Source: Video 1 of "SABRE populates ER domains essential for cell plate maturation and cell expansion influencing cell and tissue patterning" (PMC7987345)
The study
The authors delete SABRE, a gene found throughout eukaryotes, in the moss Physcomitrium patens and use live imaging to ask what it does in cell growth and division and where its protein is located.

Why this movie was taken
It is part of the basic description of the null mutant. Moss juvenile tissue (protonemata) is a network of filaments; some protrusions on it become buds, which develop into leafy shoots called gametophores. Rhizoids are filaments that grow from the gametophore base. Left panel: wild type. Right panel: sabre null (∆sabre, stop cassette inserted in the gene). Colour brightfield, no fluorescent marker or stain; plants grow in liquid medium in a microfluidic device under white light. Each frame is an extended-depth-of-focus image made from a Z-stack, one every 15 min; the printed clock runs from 0 to 42 hours. Scale bar 10 µm.

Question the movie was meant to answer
How do early gametophores develop in wild type and in plants without SABRE, in their patterning and in their growth, over the same period?

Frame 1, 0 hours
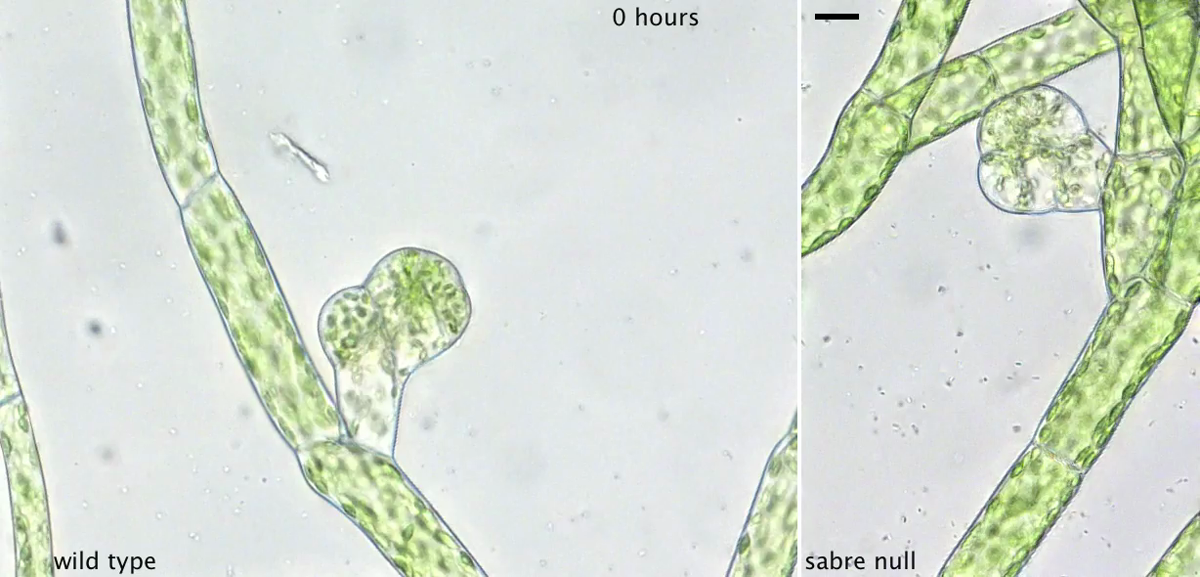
A moss filament cell can branch in two ways: it can make another tip-growing filament, or it can make a bud, a swollen initial that becomes a leafy gametophore. The choice changes both growth and division. From other work on Physcomitrium, the bud initial expands diffusely instead of only at its tip, an oblique first division distinguishes it from a filament branch (PMC5807088), and further divisions set up an apical cell that cuts off daughters in several planes. Shape therefore depends on where new walls form and how far each walled cell expands under turgor. Deleting SABRE tests whether patterning, growth or both need the protein.

Both buds have already left the filament programme. The wild-type bud rises beside a cross wall on a clear, chloroplast-poor stalk and ends in two unequal lobes. An oblique wall already runs from the notch between the lobes down to the far side of the stalk, as expected of an early oblique division, and a second wall already crosses the larger, chloroplast-rich lobe, probably the younger apical region. This bud therefore holds at least three cells. Chloroplasts stop sharply where the smaller lobe meets the stalk, but no wall is clear there yet.

The null bud has also divided, into at least three rounded cells pressed close to the parent filament, with no obvious stalk. So bud initiation and early division can occur without SABRE. The two buds may differ in stage and viewing angle, so their shapes cannot yet be compared; what each does from here is the test.

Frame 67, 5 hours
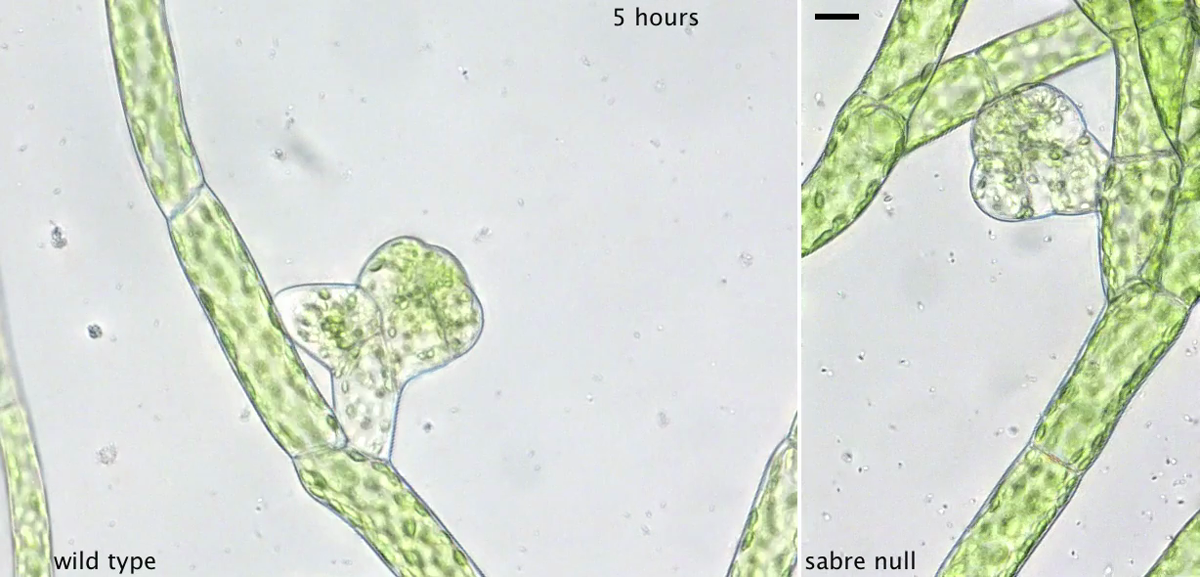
The wild-type bud is now giving its cells different jobs. Its smaller lateral cell has changed from rounded swelling to directional growth: it bulges outward toward the neighbouring filament cell, and its chloroplasts stay back near the centre, leaving a clear cap at the advancing end. The cap shows by about 3 hours and lengthens most by 5. By then a wall is visible between this cell and the stalk, where the chloroplasts already stopped at 0 hours, so the bulging cell is a separate unit, though I cannot say when the wall formed. Polarised, tip-like expansion of this kind probably marks a rhizoid initial, since basal bud cells in Physcomitrium commonly make the first rhizoids, but only continued elongation would confirm it.

The larger, chloroplast-rich lobe develops a shallow notch at its summit and another on its outer flank. This fits daughter cells rounding up on either side of their shared walls; the flank notch lies near the wall already present at 0 hours, while the summit notch may mark a newer division that is not resolved. The stalk barely changes, so growth is concentrated in the upper cells.

The null bud expands slightly at its outer side and keeps its rounded lobes, so its cells can still grow. It shows no comparable polarised outgrowth, but a difference in stage could still explain that.

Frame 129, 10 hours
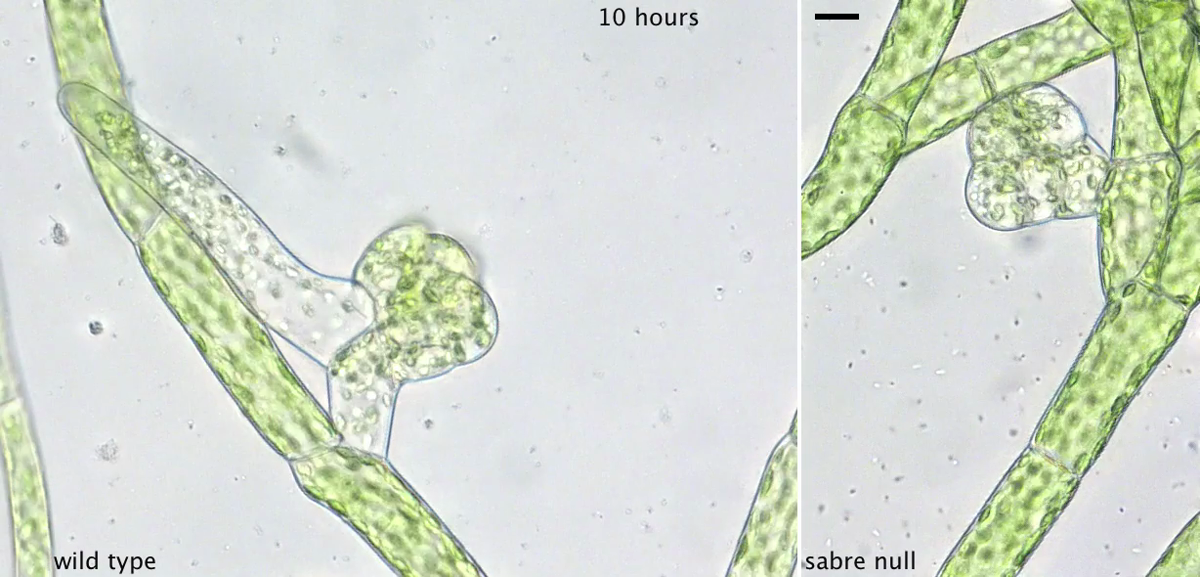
The wild-type bud now carries a committed tip-growing cell beside a slowly expanding, multicellular apical region. The lateral cell elongates to a little over three times its 5-hour length and crosses the neighbouring filament cell, speeding up from about 11 µm per hour between 8 and 9 hours to nearly 20 µm per hour after 10. Its domed end keeps advancing while its base barely widens, which fits wall delivery focused at the tip, probably by actin-guided secretion. Its chloroplasts spread forward behind the clear cap, leaving the base sparse and probably vacuole-filled. This sustained elongation strengthens the rhizoid reading, though a protonemal filament is not excluded until later features show.

The chloroplast-rich part deepens its notch and resolves into several bulging cells, and by 10 hours a wall sets off a flat, paler cell beside the stalk. Division and diffuse expansion are therefore building the future shoot here, while the stalk stays nearly unchanged.

The null bud expands only slightly. Its lobes become a little more distinct as chloroplasts rearrange, so its cells are alive and active, but none extends a tip. The growth gap is widening, although a starting-stage difference remains possible.

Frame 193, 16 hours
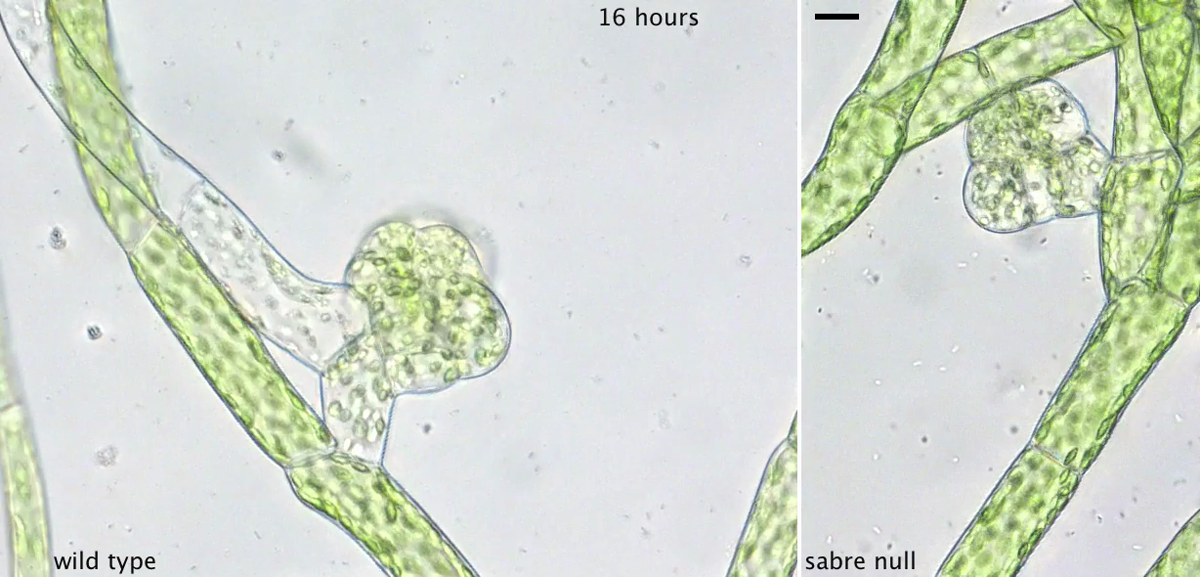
The wild-type lateral cell has now divided, turning a single tip-growing cell into a filament. Chloroplasts part around a clear band just after 11 hours, and a cross wall, probably laid down by a phragmoplast, is visible in that band before 12 and sharpens over the next two hours. The tip keeps advancing at roughly 16-18 µm per hour while the band opens and the wall first appears, then leaves view at about 12 hours, so growth after the wall forms cannot be followed. The new basal cell keeps scattered chloroplasts, while the distal cell has a nearly clear rear, probably vacuole, with its chloroplasts farther forward. Fast extension, few chloroplasts and an origin low on the bud all favour a rhizoid, though no pigmentation confirms it.

The wild-type apical region bulges further outward, still by slow diffuse expansion, and chloroplasts spread down into the stalk.

The null bud's cells keep shifting their chloroplasts, and its outer lower lobe swells slightly, but no cell grows out and no new wall is clearly resolved. Sixteen hours of very slow expansion make a simple starting-stage difference less convincing and point to restricted growth without SABRE.

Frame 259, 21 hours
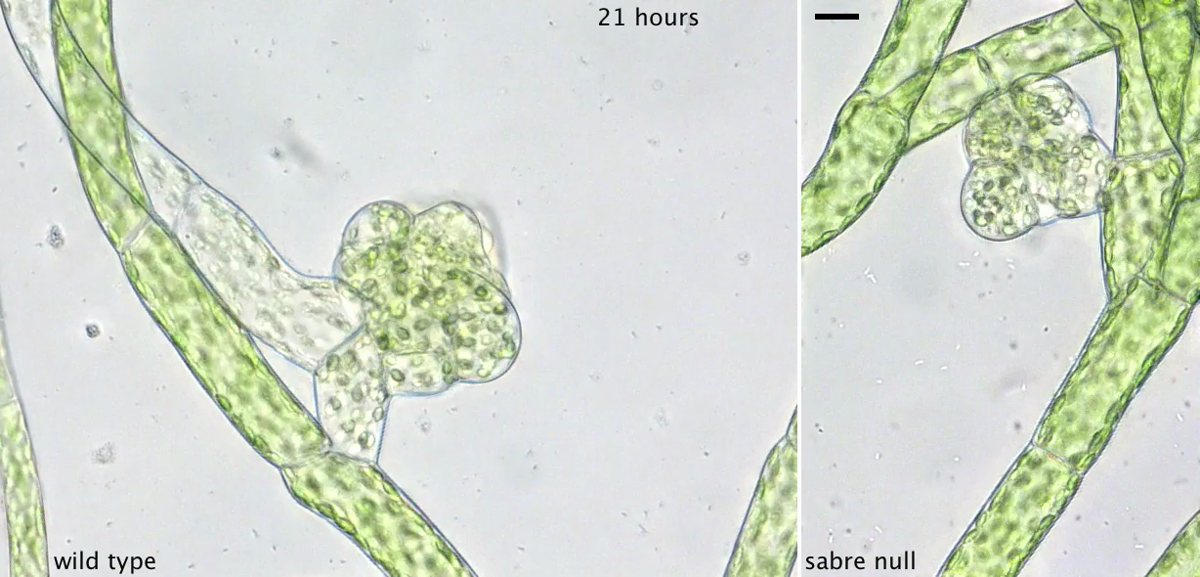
The wild-type bud is building its shoot by coupling division to diffuse expansion: its upper lobes swell outward by roughly 4-5 µm over five hours, steadily and without forming a tip. The cleft between the two summit cells deepens, probably because turgor rounds each cell while their shared wall holds them together. A small, paler cell beside the stalk now has clearer boundaries, so the bud is visibly partitioned into cells of different size and chloroplast density, but I cannot time the divisions or identify the apical cell.

The basal cell of the presumed rhizoid hardly lengthens, as expected if extension is confined to the tip cell. Chloroplasts have re-entered the formerly clear rear of the distal cell, so that clearing was a temporary cytoplasmic arrangement.

The null bud's outer lower lobe swells by only about 2 µm, and its chloroplasts redistribute. Its cells are alive and expanding weakly, but no new lobe, polarised outgrowth or clear new wall appears. Growth is therefore slowed, not abolished, without SABRE.

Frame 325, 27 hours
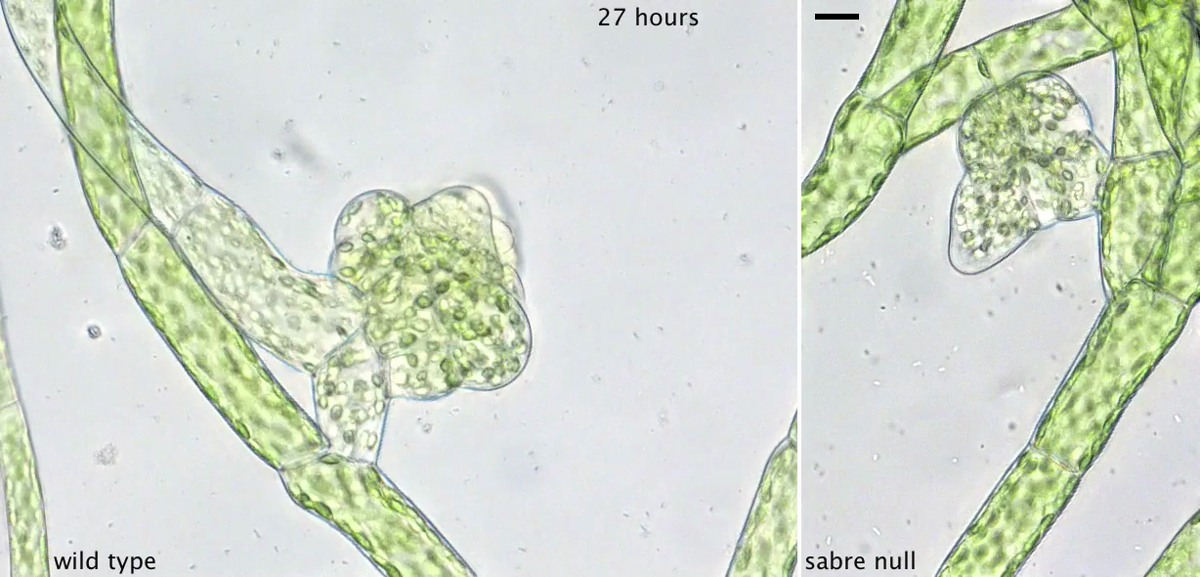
The null bud can polarise after all: its outer lower lobe switches from slow swelling to directed outgrowth. The cell first bulges as a dome, advances clearly from about 23 hours, and by 27 hours tapers to a narrower end roughly 8-10 µm farther out. Its chloroplasts stay behind a small clear cap, the same arrangement the wild-type lateral cell showed by 3-5 hours. Secretion has probably become focused at this end, making the cell a candidate rhizoid initial. If so, SABRE is not needed to specify this fate or set its growth axis, although the outgrowth appears much later in this bud. The rest of the null bud barely enlarges, so expansion still looks weak there. Starting stage, which I had discounted, may explain part of the delay.

The wild-type bud keeps expanding diffusely, its summit and outer flank gaining about 2-3 µm. Pale cells now bulge more distinctly along its upper flank, consistent with continued partitioning, but I cannot time any division.

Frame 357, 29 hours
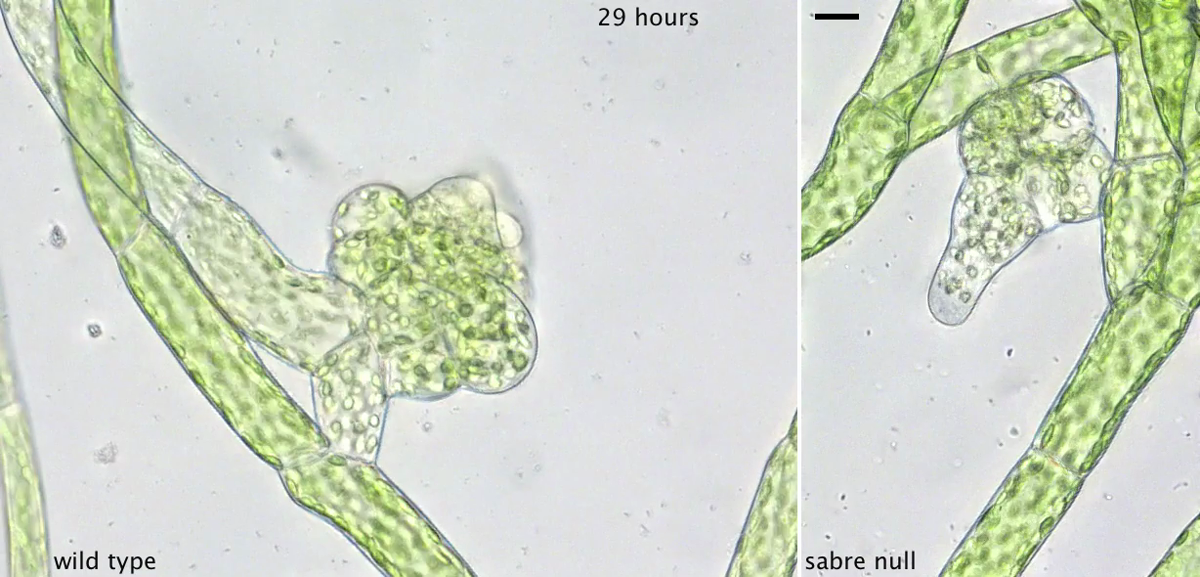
The null bud's outer cell has committed to tip growth: it adds about 12 µm in a little under three hours, more than twice its pace from 23 to 27 hours. Its tapered dome becomes a narrow tube while its base keeps its width, so new wall is now going almost entirely to the end. The tip holds a finely granular, chloroplast-free cap, probably rich in secretory vesicles, and only a few chloroplasts follow it forward. This strengthens the rhizoid-initial reading and shows that SABRE is not required to polarise or sustain such growth. The wild-type lateral cell covered a similar distance in about three quarters of an hour at its fastest, but this cell may still be accelerating, so a lower growth limit is not yet shown.

The rest of the null bud barely enlarges. Its weak growth is thus clearest in the diffusely expanding cells.

The wild-type summit swells only about 2 µm, but a pale lobe behind it has risen almost level with it, so a second part of the shoot is growing there out of focus. The lower lobe is more clearly outlined as a separate unit, consistent with continued partitioning without timing a division.

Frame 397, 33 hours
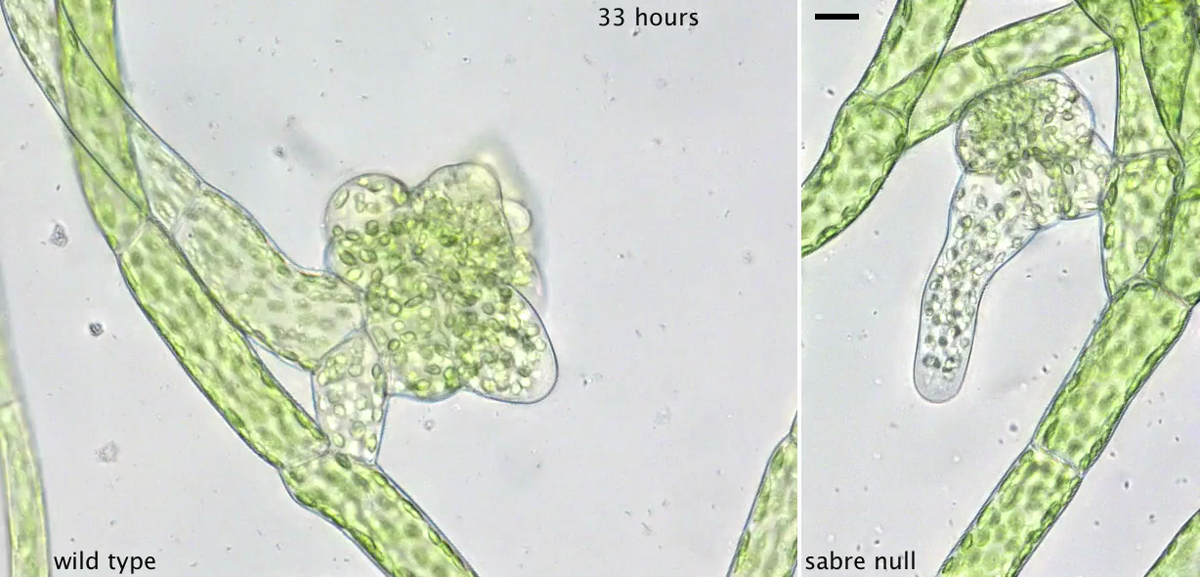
The null bud's presumed rhizoid is now in sustained tip growth: it adds about 18 µm in a little over three hours at a fairly steady pace, curving gently while the new tube keeps nearly the same width. Its clear cap travels with the end as chloroplasts stream into the shaft behind it. Polarised secretion is therefore maintained without SABRE. Its 5-6 µm per hour is only slightly faster than before and about a third of the wild-type cell's fastest pace, which hints at slower growth, though one cell at a possibly different stage cannot settle it. No cross wall is clear, and the rest of this bud barely enlarges.

The wild-type bud starts two new projections. Its lower outer lobe changes from rounded swelling to directed expansion, mostly after 31 hours; it gains about 5 µm and develops a pale leading margin, possibly a second rhizoid initial, though an elongating shoot cell is not excluded. Behind the summit, the pale lobe overtops it from about 31-32 hours and begins to taper, possibly a young leaf, although it lies out of focus. The summit cells themselves swell about 3-4 µm, continuing diffuse growth.

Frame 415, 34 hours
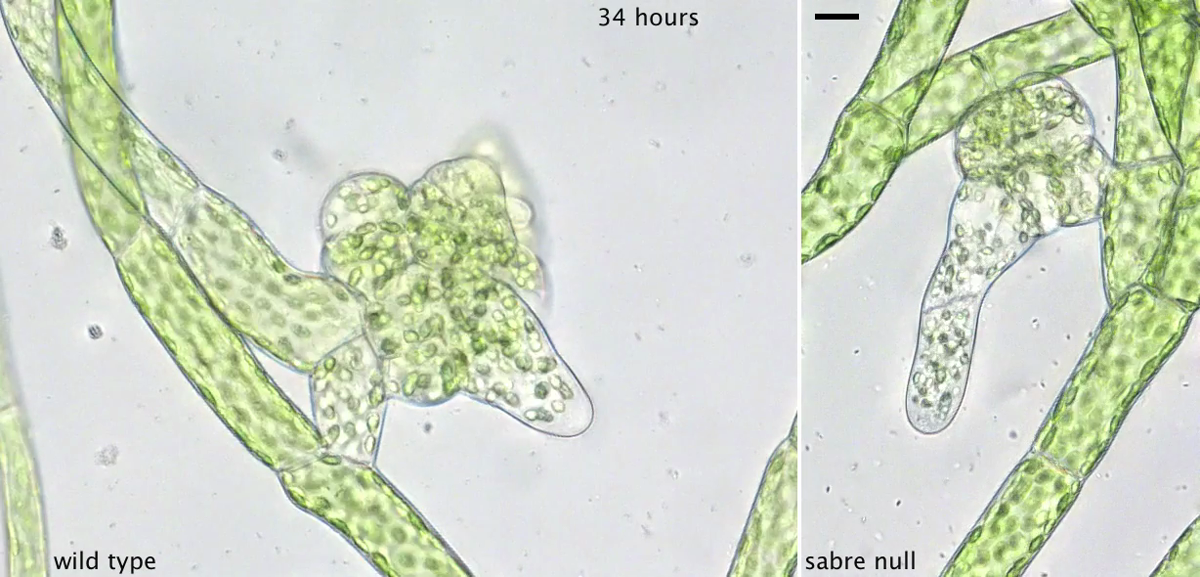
The null bud's presumed rhizoid now divides, becoming a filament of a tip cell and a basal cell. Chloroplasts first draw apart within the shaft, leaving a clear band where the spindle and then the phragmoplast probably sit. A faint line crosses this band and sharpens into a slightly oblique cross wall by 34 hours, as chloroplasts move back toward it. SABRE is therefore not required to position a division plane or build a cell plate here, though a wall that looks complete in brightfield could still be defective. The tip adds about 7 µm and keeps its clear cap, so polarised growth continues through the division. The rest of this bud barely enlarges.

The wild-type lower lobe commits to tip growth, adding roughly 11 µm and narrowing behind a clear cap, which makes a second rhizoid initial much more likely than an elongating shoot cell. This newly emerging cell outpaces the established null one, adding to the hint of slower tip growth without SABRE. The broad wild-type summit changes little, while the tapered projection behind it stays above it and narrows toward its end.

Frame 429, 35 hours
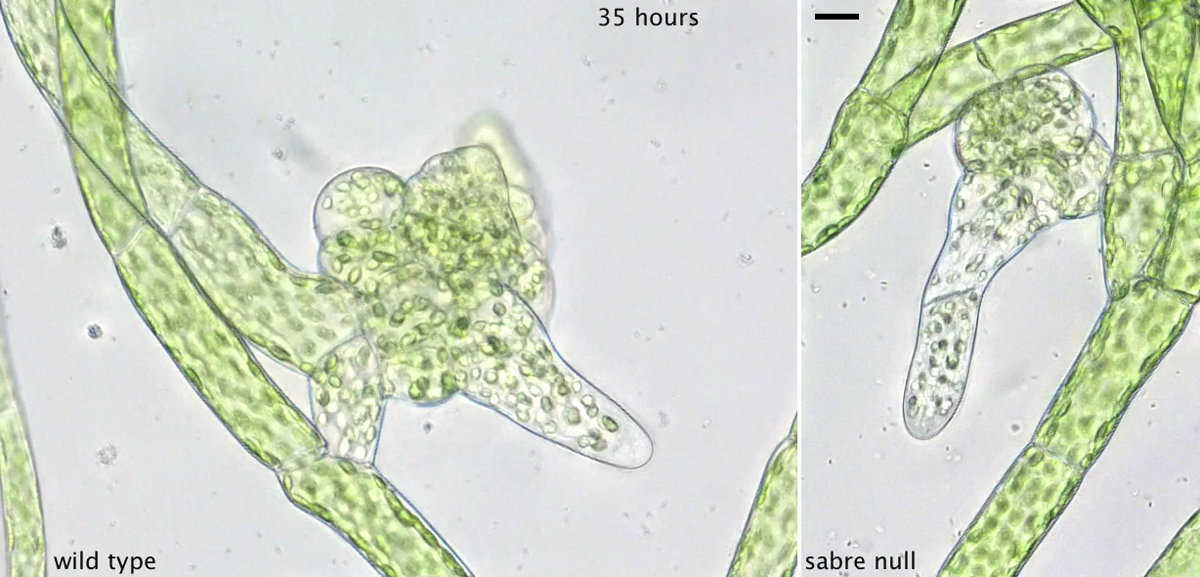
The wild-type bud is now driving its second presumed rhizoid into fast tip growth: the cell adds about 15 µm in little over an hour, roughly 12 µm per hour, still short of the first one's fastest pace. Its narrow shaft lengthens behind a persistent clear cap while chloroplasts spread forward and thin out along it, probably as the vacuole enlarges to fill the new volume. At the same time the outer summit cell swells about 2-3 µm on its free side and becomes paler, and the tapered projection behind the summit keeps rising, so diffuse and tip growth proceed together in this bud.

The null's new cross wall holds as a sharp, complete-looking line, and chloroplasts thin out on its basal side. Its tip, however, advances only about 1-2 µm and keeps just a small cap. Growth continued while the wall was forming, but it nearly stalls just afterwards. This may be a transient pause around cytokinesis or a defect without SABRE, and only its recovery or arrest can separate these. The rest of the null bud scarcely expands.

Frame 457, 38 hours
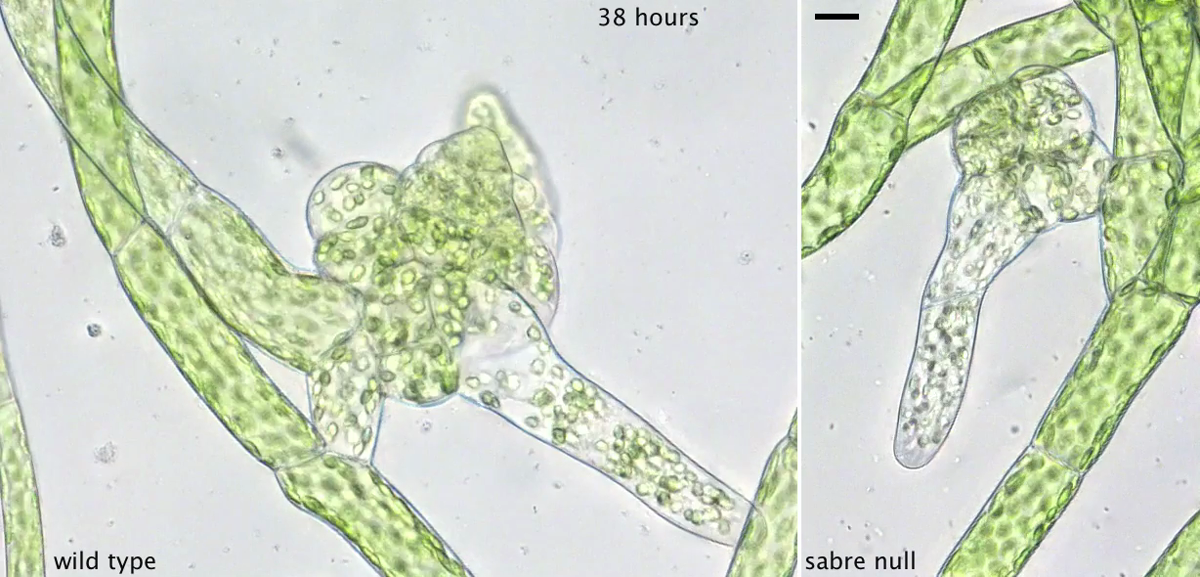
The wild-type bud is extending its second presumed rhizoid while its shoot side rises behind it. The rhizoid tip advances at about 14 µm per hour and by 38 hours crosses the near edge of the neighbouring filament. Most chloroplasts travel forward and leave a nearly clear base crossed by faint strands, probably an enlarging vacuole with cytoplasm threaded through it, as in the first rhizoid. At the end of the interval the chloroplasts part around a clear band across the shaft, the arrangement that came before a cross wall in the first rhizoid, but no wall is clear yet. On the far flank of the shoot, the tapered projection rises by another 5 µm and now shows chloroplasts. It could be a young leaf, though its cells are not resolved. The broad summit rises about 4 µm, and the outer summit cell swells only 1-2 µm.

The null tip cell recovers from its near-stall, gaining about 7 µm at a slow pace. The stall was therefore not an arrest, but at about 3 µm per hour growth stays below its earlier 5-6 µm per hour and near a quarter of the wild-type rate. SABRE thus seems to matter more for the extent of growth than for its direction. The upper null lobes bulge only slightly and form no shoot-like projection.

